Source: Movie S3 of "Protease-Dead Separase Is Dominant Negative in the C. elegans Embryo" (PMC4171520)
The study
Separase is a protease that cuts cohesin so that chromosomes can separate at anaphase. The authors made worm lines expressing a separase with a point mutation in its protease domain (C1040S), fused to GFP, and test what it does in embryos that also have normal endogenous separase. The lines are kept on gfp RNAi to silence the transgene, then moved off it for several generations (five for the matching figure) so that it is expressed again.

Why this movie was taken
It is one of a pair on mitosis in early embryos; the other shows the wild-type separase fusion. Green is protease-dead separase (SEP-1 PD::GFP, pie-1 promoter); red is histone H2B::mCherry, marking chromosomes. Live spinning-disc confocal imaging, 60X objective, single z plane, one panel, both channels overlaid, display levels adjusted. One image every 30 s, 66 frames, so about 32 min if every image was kept. No clock or scale bar is visible in the frames supplied.

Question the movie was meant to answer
Where is protease-dead separase in the embryo during mitosis, relative to the chromosomes, and does this change over time?

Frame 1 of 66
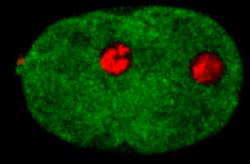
This is a one-cell *C. elegans* embryo before its first mitosis, with the egg and sperm genomes still in separate pronuclei. H2B::mCherry fills both. The small H2B-positive body outside one end is probably a polar body, which would make that end anterior. The pronucleus nearer it is then the oocyte's, partway through its migration, and the one near the opposite, posterior pole is the sperm's. The paired indentations at mid-embryo, with no boundary between them, fit the transient pseudocleavage furrow rather than cytokinesis.

In other work, the pronuclei meet, their envelopes break down and the chromosomes align on one spindle. Cohesin holds sister chromatids together while securin restrains separase; at anaphase onset the APC/C triggers securin's destruction, and separase cuts cohesin. Worm separase also promotes vesicle exocytosis, including during cytokinesis.

SEP-1 PD::GFP should be unable to cut, yet may still bind partners and substrates, competing with the endogenous enzyme. The test is whether it reaches the chromosomes and other mitotic sites, and whether it leaves them on time.

For now it is diffuse in the cytoplasm and largely excluded from both pronuclei, so the nuclear envelopes probably still keep it from chromatin. The oocyte chromatin looks clumped around a dark gap, perhaps early condensation, though a single plane cannot settle this.

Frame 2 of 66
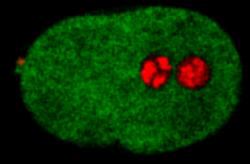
The two pronuclei are being drawn together: the oocyte pronucleus has travelled nearly a fifth of the embryo's length toward the posterior, while the sperm pronucleus has moved about a third as far toward it. Only a thin strip of cytoplasm now separates them, well into the posterior half. In other work, dynein carries the oocyte pronucleus along microtubules from the sperm's centrosomes, with a fast final phase. If these frames are 30 s apart, a 50 µm embryo gives roughly 9 µm in that time, which fits such transport.

The mid-embryo indentation has flattened on one side and persists as a notch on the other, supporting a relaxing pseudocleavage furrow. H2B in the oocyte pronucleus has resolved into separate clumps, and the sperm chromatin has become more uneven, so both genomes are probably condensing in prophase.

SEP-1 PD::GFP remains diffuse in the cytoplasm and largely outside both pronuclei. Chromatin condensation is therefore advancing without visible recruitment of the mutant protease, consistent with envelopes that still act as barriers.

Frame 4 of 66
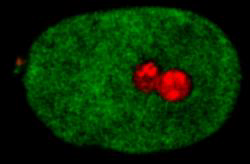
The two pronuclei have met and, as a pair, are starting back toward the middle of the embryo. The oocyte pronucleus had stopped its posterior run and then reversed, while the sperm pronucleus kept moving anteriorly, so their common centre shifted from about 70% to 63% of embryo length. In other work, dynein pulling on astral microtubules centres the pronuclei with their centrosomes and rotates the complex onto the long axis. The pair's tilt of roughly 15–20° may be the start of that rotation, but centrosomes are unlabelled.

H2B still forms two bodies pressed together, so the genomes have not mixed. The oocyte pronucleus now shows a clump beside fainter H2B, probably because this plane cuts through less chromatin, rather than because it has decondensed. The pseudocleavage notch has almost gone.

SEP-1 PD::GFP remains cytoplasmic and outside both pronuclei, with no visible chromosome enrichment: contact between pronuclei does not admit it, and the envelopes probably still hold.

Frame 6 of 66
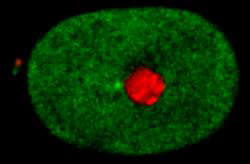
SEP-1 PD::GFP has reached its first visible mitotic site: a compact focus about 2 µm anterior to the pronuclei, near the embryo's long axis. It appears as the complex moves forward and stays at a near-constant distance from it, so it is probably a centrosome coupled to the pronuclei rather than drifting cytoplasmic material. Separase is reported at centrosomes in other worm work. The partner centrosome is not visible, perhaps because it lies out of this plane.

Centration continues, carrying the H2B-marked complex to about 56% of embryo length. An anterior centrosome near the axis would fit the rotation that sets up an anterior–posterior spindle. H2B now forms one rounded mass, but one pronucleus faded as the other stayed bright, so the pair has probably turned in depth rather than fused.

The chromatin is uneven but sharply bounded and without visible SEP-1 PD::GFP, suggesting that the envelopes still exclude it. The pseudocleavage notch has smoothed away.

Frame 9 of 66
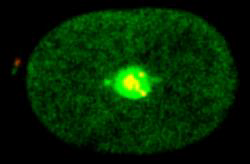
SEP-1 PD::GFP has abruptly gained access to the chromosomes, most likely because the pronuclear envelopes became permeable. First, H2B resolved into separate condensed bodies while the fusion was still largely excluded. One image later the fusion filled the nuclear space, and it then brightened sharply, all within about a minute at 30 s per image. Soluble H2B faded from the space as the fusion entered, as expected if the barrier failed in both directions.

The fusion now far exceeds its cytoplasmic level, so simple mixing is not enough: something there must bind or retain it. It covers the chromosomes and the space around them, and this near-saturated overlay cannot show which holds more.

H2B is gathering centrally, with two bodies still apart, fitting prometaphase congression. The complex has reached mid-embryo, and a fainter posterior SEP-1 PD::GFP focus now lies opposite the anterior one. This strengthens the centrosome reading and suggests that the spindle axis is already anterior–posterior.

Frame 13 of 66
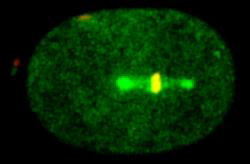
The embryo has completed congression and is in metaphase, with SEP-1 PD::GFP redistributing on the spindle. H2B gathers into a narrow plate over about a minute at 30 s per image, and the plate is still single, with no resolved anaphase gap. Plate formation therefore did not visibly fail with the mutant present; whether sisters separate on time remains to be seen.

The fusion narrows from a rounded cloud to a spindle shape, then largely drains from between poles and plate, while still overlapping H2B and brightening at both centrosomes. This suggests separate pools: bound ones at chromosomes and centrosomes, and a looser one that disperses, perhaps as envelope remnants disassemble or spindle binding weakens.

The spindle first shortens slightly, then lengthens from roughly 10 to 15 µm (assuming a 50 µm embryo), while the plate moves from mid-embryo to about 62% of its length. In other work, stronger posterior cortical dynein pulling displaces the spindle this way, preparing an unequal division.

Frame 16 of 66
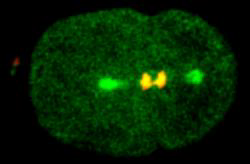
The embryo has entered anaphase, but its sister chromatids are not parting cleanly. The H2B-marked plate first broadens, then splits into two masses about 4 µm apart (assuming a 50 µm embryo) that are still joined by an H2B-positive bridge. Some cohesin has therefore probably been cut, by endogenous separase. The bridge may mark cohesion left intact because the mutant occupies substrates or partners, although tangled DNA or merely late-separating arms remain possible.

The spindle keeps pulling: its poles move from about 15 to 21 µm apart, outpacing the chromatin. The cell cycle has not waited either, since a cytokinetic furrow now indents both sides of the embryo over the bridge, at about 60% of its length.

SEP-1 PD::GFP stays on both chromatin masses, the bridge and the centrosomes, where it tapers toward the chromosomes. H2B is more prominent at the chromatin edges, perhaps because some fusion is leaving. No clear cortical or furrow enrichment is visible yet.

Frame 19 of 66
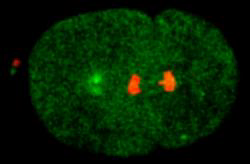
The sister chromatid sets have come apart, and SEP-1 PD::GFP is now leaving them. The H2B bridge is lost within one image, so it resolved or broke, or moved out of this plane. The sets then part steadily from about 4 to 8 µm (assuming a 50 µm embryo). H2B still trails from the posterior set, probably a lagging arm or bridge remnant. Any block by the mutant was therefore partial or brief here, presumably because endogenous separase cut enough cohesin and the spindle pulled through the rest.

The fusion on chromatin falls to less than half over three images at 30 s each, while H2B brightness holds steady. This continues a slight decline already under way when the sets were bridged, so release is gradual and is not triggered by their parting. Enough remains on the parted sets to show that staying bound does not need cohesion between sisters. Separase's binding sites or cell-cycle state probably change through anaphase.

The posterior centrosome loses its signal first; the anterior one fades, then resolves into two foci across the spindle axis. This fits pericentriolar material dispersing as centriole-containing halves separate, faster where cortical pulling is stronger. The furrow deepens slightly, to about 2 to 2.5 µm on each side, without clear fusion enrichment.

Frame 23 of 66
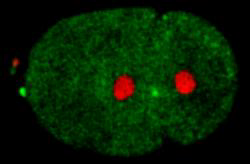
The embryo has exited mitosis and is rebuilding two nuclei, while SEP-1 PD::GFP moves on to cytokinetic sites. Chromatin falls below the cytoplasmic fusion level within one image of the last note, and the H2B trail on the posterior set retracts and disappears by the next. The cohesion problem therefore did not leave a lasting visible link. Both H2B masses then round up, growing about 1.5- to 2-fold in area and dimming slightly, as expected if envelopes are re-forming and chromatin is decondensing. They move from about 8 to 14 µm apart (assuming a 50 µm embryo).

The fusion's anterior centrosome signal breaks up and is lost. Between the nuclei, the fusion first forms a faint streak, then a focus that brightens over the last two images, close to the division plane. This is probably the compacting central spindle or forming midbody, where separase is found in other work and linked to exocytosis. Faint fusion also lies beneath one furrow, but no continuous boundary is resolved, so cytokinesis is not demonstrably complete.

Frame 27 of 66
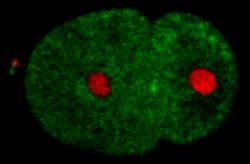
The two daughter nuclei are moving apart into the future AB and P1 cells, while SEP-1 PD::GFP remains at a probable midbody. The nuclei separate steadily from about 14 to 24 µm (assuming a 50 µm embryo), the anterior one nearing its cell's centre and the posterior one passing slightly beyond its own. Astral microtubules and dynein probably drive this.

The fusion focus stays near the line between the furrow notches and follows neither nucleus, supporting a division-site structure over residual centrosomal material. Its brightness fluctuates without a clear trend, and the spot beneath one furrow disappears. The notches hold at roughly 2 to 3 µm deep on both sides. With no continuous boundary resolved, abscission cannot be judged.

The posterior nucleus enlarges, fitting import and decondensation. The anterior one first grows, then loses about a quarter of its area and dims, probably because it shifts in depth. Neither visibly regains SEP-1 PD::GFP, consistent with restored nuclear exclusion and no persistent strong chromatin binding. H2B shows no reconnecting bridge, so the anaphase defect did not prevent two separate nuclei from forming.

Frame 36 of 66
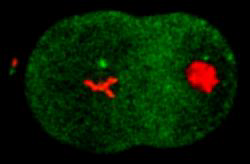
The next mitosis has begun asynchronously: AB-side chromosomes condense while P1's nucleus lags. H2B on the AB side clumps, resolves into condensed chromosomes over about a minute, then gathers into a compact branched array, probably in prometaphase. P1's nucleus stays filled with H2B, becoming only larger and angular. AB normally divides first, partly because it receives more mitotic activators and P1's replication is slower.

SEP-1 PD::GFP is again recruited to foci beside both nuclei, brighter and more obvious in AB. These are probably centrosomes; AB's successive foci on opposite sides of its nucleus suggest a transverse axis. The dark rim around AB chromatin shrinks in the last image and the chromosomes gain a slight fusion tint, suggesting that its envelope is opening.

The furrow becomes shallower, from about 3 to 1.5 µm on each side. The embryo carrying the wild-type fusion flattens its furrow at least as much at this stage, so this fits daughters pressing together and is no sign that the furrow has regressed. The midbody-like focus weakens but persists, drifting about 3 µm posteriorly onto P1's side of the indentations. In other work, the first midbody is released and taken up by a daughter cell [PMC5087666], which could explain the drift.

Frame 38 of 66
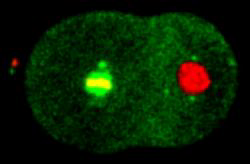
AB's nuclear envelope has now opened, and SEP-1 PD::GFP has repeated its first-mitosis entry. The fusion fills the space around the chromosomes within one image and brightens well above cytoplasmic level by the next, overlapping H2B. Recruitment is therefore renewed each cycle, again probably by binding sites exposed when the barrier fails. Meanwhile the branched H2B array is pulled into one compact plate, lying along the embryo's long axis between a clear centrosomal focus and a fainter opposite one. This supports a transverse AB spindle nearing metaphase.

P1's nucleus still excludes the fusion, so access follows each nucleus's own cell-cycle state. That asynchrony fits separate cells but does not prove them.

The P1 nucleus rounds up and shifts about 2 µm anteriorly (assuming a 50 µm embryo), with fusion foci now visible on opposite transverse sides. In other work, P1's centrosome pair centres and rotates onto the long axis; rotation has not clearly begun here.

The midbody-like focus is still present on P1's side of the division plane.

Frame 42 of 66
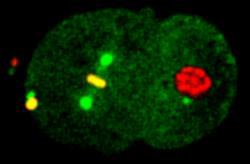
AB is now in metaphase, and SEP-1 PD::GFP repeats its first-division redistribution. The cloud around the plate narrows into a spindle shape, then drains from between the poles over about 60–90 s at 30 s per image, leaving fusion on both brightening centrosomes and on the plate. This again suggests a loose spindle pool that disperses and bound pools that stay. The H2B plate shortens but remains single; the poles hold about 11 to 12 µm apart (assuming a 50 µm embryo) as the spindle tilts slightly, so anaphase has not visibly begun.

P1 has advanced into prophase: its H2B resolves into condensed strands while its nucleus still excludes the fusion.

The indentations between AB and P1 sharpen on both sides, from about 1.5 to 2.5 µm deep, probably because AB rounds up in mitosis. Two separate cells would do this, although no boundary between them is resolved.

A body bearing H2B and the fusion appears at AB's anterior edge, probably the second polar body moving into this plane, with fusion possibly retained from meiosis.

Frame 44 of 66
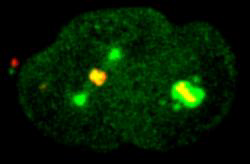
AB is probably entering anaphase, while P1's nuclear envelope opens about 3 min after AB's. AB's H2B plate thickens into a lobed mass with no clear gap, even as its poles move from about 11 to 13 µm apart (assuming a 50 µm embryo). Spindle force is thus outpacing chromatid parting again, fitting incomplete cohesin cutting, although tilt in depth could hide a gap. AB's anterior surface also develops a hollow where the plane across the spindle would meet it, perhaps an early furrow. SEP-1 PD::GFP persists on the chromatin and poles, so it has not left at this onset; H2B is slightly more prominent at the chromatin edge.

In P1, the fusion floods the nuclear space within one image and saturates by the next, as the H2B strands compact into a plate. This third repeat strongly ties access to each nucleus's own envelope breakdown. P1's plate is oblique, with faint foci on either side, so its spindle has probably rotated only partway toward the long axis.

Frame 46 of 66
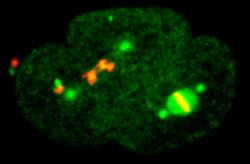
AB is now clearly in anaphase, with its sister chromatids failing to part cleanly as in the first division. Its H2B mass first becomes irregular, then splits into two ragged sets about 4 µm apart that remain bridged, while the poles move from about 13 to 17 µm (assuming a 50 µm embryo). A second bridge makes chance tangling less likely and fits mutant interference with cohesin cutting; the embryo with the wild-type fusion parts its AB chromatids without one. The anterior hollow sharpens into a furrow facing the spindle's middle, so AB does not wait for the bridge to resolve.

SEP-1 PD::GFP declines by about a third on AB chromatin, revealing more H2B, and then weakens at the poles. Loss from chromatin again starts while the sets are still joined, suggesting that cell-cycle state, rather than completed segregation, triggers release.

P1's plate straightens and its fusion-filled spindle region becomes rounder, with none of AB's loss. Its centrosomes brighten as the spindle swings from about 55° to 35° off the long axis, probably through cortical dynein.

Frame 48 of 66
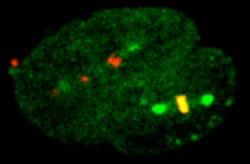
AB's sister chromatids have parted, and SEP-1 PD::GFP has left them. The bridge is gone from this plane within one image, and the sets move from about 4 to 6 and then 8 µm apart (assuming a 50 µm embryo). The anterior set shrinks, probably tilting out of plane, so full segregation cannot be confirmed. The fusion fades at both poles, with the posterior remnant stretched as pericentriolar material disperses.

P1 repeats the metaphase redistribution: the fusion drains from the rounded cloud within two images but stays on plate and centrosomes. Its spindle swings from about 35° to 11° off the long axis, nearly completing rotation. The plate shortens and thickens without a gap, perhaps approaching anaphase. A small fusion focus just anterior to P1's leading pole is probably the first-division midbody.

AB's anterior hollow becomes much shallower in the last image. AB's spindle is also tilting out of this plane, so its furrow may be too, or its daughters may be pressing together; no boundary is resolved.

Puncta near P1's posterior cortex become clearer; their identity, perhaps granules or vesicles, is unknown.

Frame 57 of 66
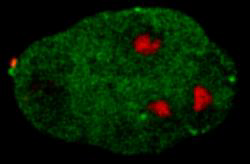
P1 has completed anaphase, begun to cleave and started rebuilding two nuclei, with its sister chromatids parting more cleanly than before. The plate widens into two edges, then becomes parallel H2B sets about 5 µm apart with a clear gap, as the poles move from about 11 to 16 µm apart (assuming a 50 µm embryo). This weakens the idea that the mutant always causes an obvious bridge, although a faint H2B trail later joins the posterior mass before being absorbed.

SEP-1 PD::GFP dims on both separating sets and is gone by about 2 min after the split begins, supporting cell-cycle-triggered release. Centrosomal fusion lasts longer, again disappearing first posteriorly. The rounded nuclei exclude it, and no clear new midbody focus forms.

A new furrow notches P1's surface over the parting sets within a minute, and the posterior daughter then bulges as its own lobe. Fusion level steps down about twofold over 1–2 µm along a curve from notch to notch around it, probably the new cell's boundary, although P1's posterior cytoplasm was already dimmer.

One AB daughter returns to this plane as a large, lobed nucleus; a dark anterior region with faint H2B probably marks the other. AB's anterior furrow is again 3–4 µm deep before the whole outline smooths. The wild-type-fusion embryo smooths in the same way, so this fits cells pressing together.

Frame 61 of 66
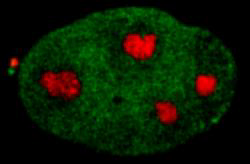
The embryo is settling into interphase with four nuclei, and SEP-1 PD::GFP stays off all of their chromatin. AB's anterior daughter nucleus, suspected last time from faint H2B in a dark region, brightens into a complete nucleus over about 90 s, probably by moving into this plane. AB's bridged anaphase therefore still yielded two nuclei. Both are lobed: the anterior one is uneven and multi-part, while the other enlarges but keeps its notch. AB daughter nuclei of the same age are round in the wild-type-fusion embryo, so lobing may reflect uneven reassembly around imperfectly segregated chromatin, though a centrosome pressing into a young nucleus could also make a notch.

P1's posterior daughter nucleus rounds up with little growth, while the anterior one gains about half its area and stays angular. The fusion's last clear centrosomal focus, beside the anterior one, is gone in about a minute. The line between them tilts from about 13° to 35° as the posterior nucleus shifts sideways.

The outline smooths, leaving one shallow indentation near the posterior end, where a sharp step in fusion level still sets P1's posterior daughter apart from its neighbours. The four nuclei lie in the rhombus of a normal four-cell embryo. Together these favour completed divisions, although unlabelled membranes leave this open.

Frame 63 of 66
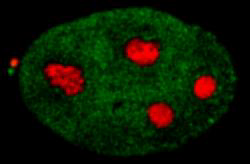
The embryo is advancing through interphase, with P1's daughter nuclei rebuilding a few minutes behind AB's. P1's anterior daughter nucleus stays angular for one image, then becomes a smooth disc, growing from about 4.8 to 5.7 µm across (assuming a 50 µm embryo); its posterior sister rounds and enlarges less. Nuclear import and decondensation probably drive this, with a shift in depth contributing to the sudden change. The tilt between them holds near 33°.

AB's nuclei have different textures. The posterior one loses much of its notch, fitting a young nucleus smoothing out, while small H2B-poor spots inside could be nucleoli. The anterior one stays elongated and multi-lobed, its H2B more sharply clumped. This could be early condensation or persistent abnormal architecture after the bridged anaphase.

SEP-1 PD::GFP remains excluded from all four nuclei, with no clear centrosomal foci yet. The posterior indentation nearly vanishes while the step in fusion level beside it remains, so the outline can smooth without the cells merging, as it does in the wild-type-fusion embryo.

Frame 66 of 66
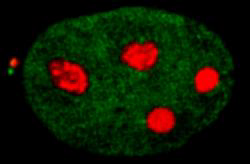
The embryo ends with four nuclei, and SEP-1 PD::GFP is back in its interphase pattern: cytoplasmic and kept out of chromatin. P1's daughter nuclei keep growing, from roughly 5.7 to 6.5 µm and 5.3 to 6 µm across (assuming a 50 µm embryo), and move from about 12 to 14 µm apart, probably through continued import and microtubule pulling.

A faint fusion focus appears beside P1's anterior daughter nucleus and persists, weakening by the end; it may be early centrosomal recruitment. The posterior AB nucleus grows but keeps a shallow notch of about half a micrometre; a slight fusion signal there fits a centrosome pressing in. The anterior AB nucleus becomes a clearer oval with H2B-poor gaps, consistent with early condensation or a nucleolus.

The step in fusion level around P1's posterior daughter softens by the last image, perhaps as the plane shifts or the cytoplasm evens out, so no boundary is sharp at the end. The wild-type-fusion embryo also shows none in its smooth interphase outline, so their absence says little about cytokinesis.

Across three mitoses, the mutant reached chromosomes when envelopes opened and left during anaphase, so neither step needs its own protease activity, although endogenous separase could assist.

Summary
The embryo ran three mitoses in about 32 min, assuming 30 s per image. In interphase, SEP-1 PD::GFP was cytoplasmic and the nuclear envelopes probably kept it from chromatin, although centrosomes recruited it before the envelopes opened. The two pronuclei met and centred by about 2.5 min. By 3.5–4 min their envelopes had opened, and the mutant flooded the chromosome region above its cytoplasmic level. By metaphase (6 min) the surrounding cloud had largely drained, leaving plate and centrosome pools. In anaphase (7.5–9 min) the sister sets were bridged before parting, and the fusion left chromatin gradually, starting while they were still joined. A focus, probably the midbody, then persisted and drifted onto P1's side.

AB repeated this sequence: entry near 18 min, metaphase at 20.5 min, bridged anaphase at 22.5 min. P1 opened its envelope about 3 min after AB, split cleanly near 24.5 min and furrowed. Endogenous separase presumably cut enough cohesin. The embryo ended with four nuclei placed as in a normal four-cell embryo. Its furrows flattened and its outline smoothed, but so did those of the embryo with the wild-type fusion, so failed cytokinesis is not shown.

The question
SEP-1 PD::GFP associates with chromosomes from envelope opening until anaphase, and its location changes through the cycle. It is outside nuclei (frames 1–6), fills the chromosome region (9), lies on plate and centrosomes (13, 42), remains on early anaphase chromatin at a reduced level (16), declines further (19, 46) and is absent from rebuilt nuclei (23, 66). P1 repeats this (43–57).

The movie answers clearly for this timing, but only partly for exact sites. One near-saturated overlay cannot separate chromosome arms, kinetochores and adjacent spindle; endogenous worm separase is reported at centromeres until metaphase and throughout chromatin in anaphase [PMC3722485]. The wild-type fusion in the companion movie enters, drains and leaves chromatin in the same order, falling below cytoplasmic level about 2 min after sisters part. The mutation therefore does not visibly change where separase goes; what differs is how promptly and cleanly sisters separate.

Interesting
1. Sister separation is late and untidy. From fusion entry to the split takes about 4, 4.5 and 3.5 min in the zygote, AB and P1, against about 3, 2.5 and 2–2.5 min with the wild-type fusion; other control zygotes take 3 min from envelope breakdown to anaphase [PMC10488725]. The spindle cloud half-drains 1.5–2.5 min before the split, against under 1 min. The first two anaphases are bridged and AB's daughter nuclei are lobed; neither is seen in the control. The mutant may shield cohesin while the cell cycle runs on. Moderate confidence, with one embryo each. Test with many z-stacked embryos, tagged cohesin, and partial cohesin depletion.

2. The probable first midbody keeps a fusion focus for many minutes, while the wild-type-fusion embryo shows no comparable focus in its plane. The mutant may be slow to leave midbody sites. Cytokinesis itself may well succeed: AB and P1 stay asynchronous, each furrows, and P1's posterior daughter is set off by a sharp step in fusion level. Low to moderate confidence. Test with membrane and midbody markers, and photobleaching across each boundary.

3. At each envelope opening, the fusion concentrates around the chromosomes, then drains while plate and centrosome pools remain, as the wild-type fusion does. This suggests a transient spindle-region binding site or membrane-bounded compartment that does not depend on protease activity. High confidence in the pattern, low in mechanism. Test with photobleaching, an ER marker, microtubule depolymerisation and GFP alone.

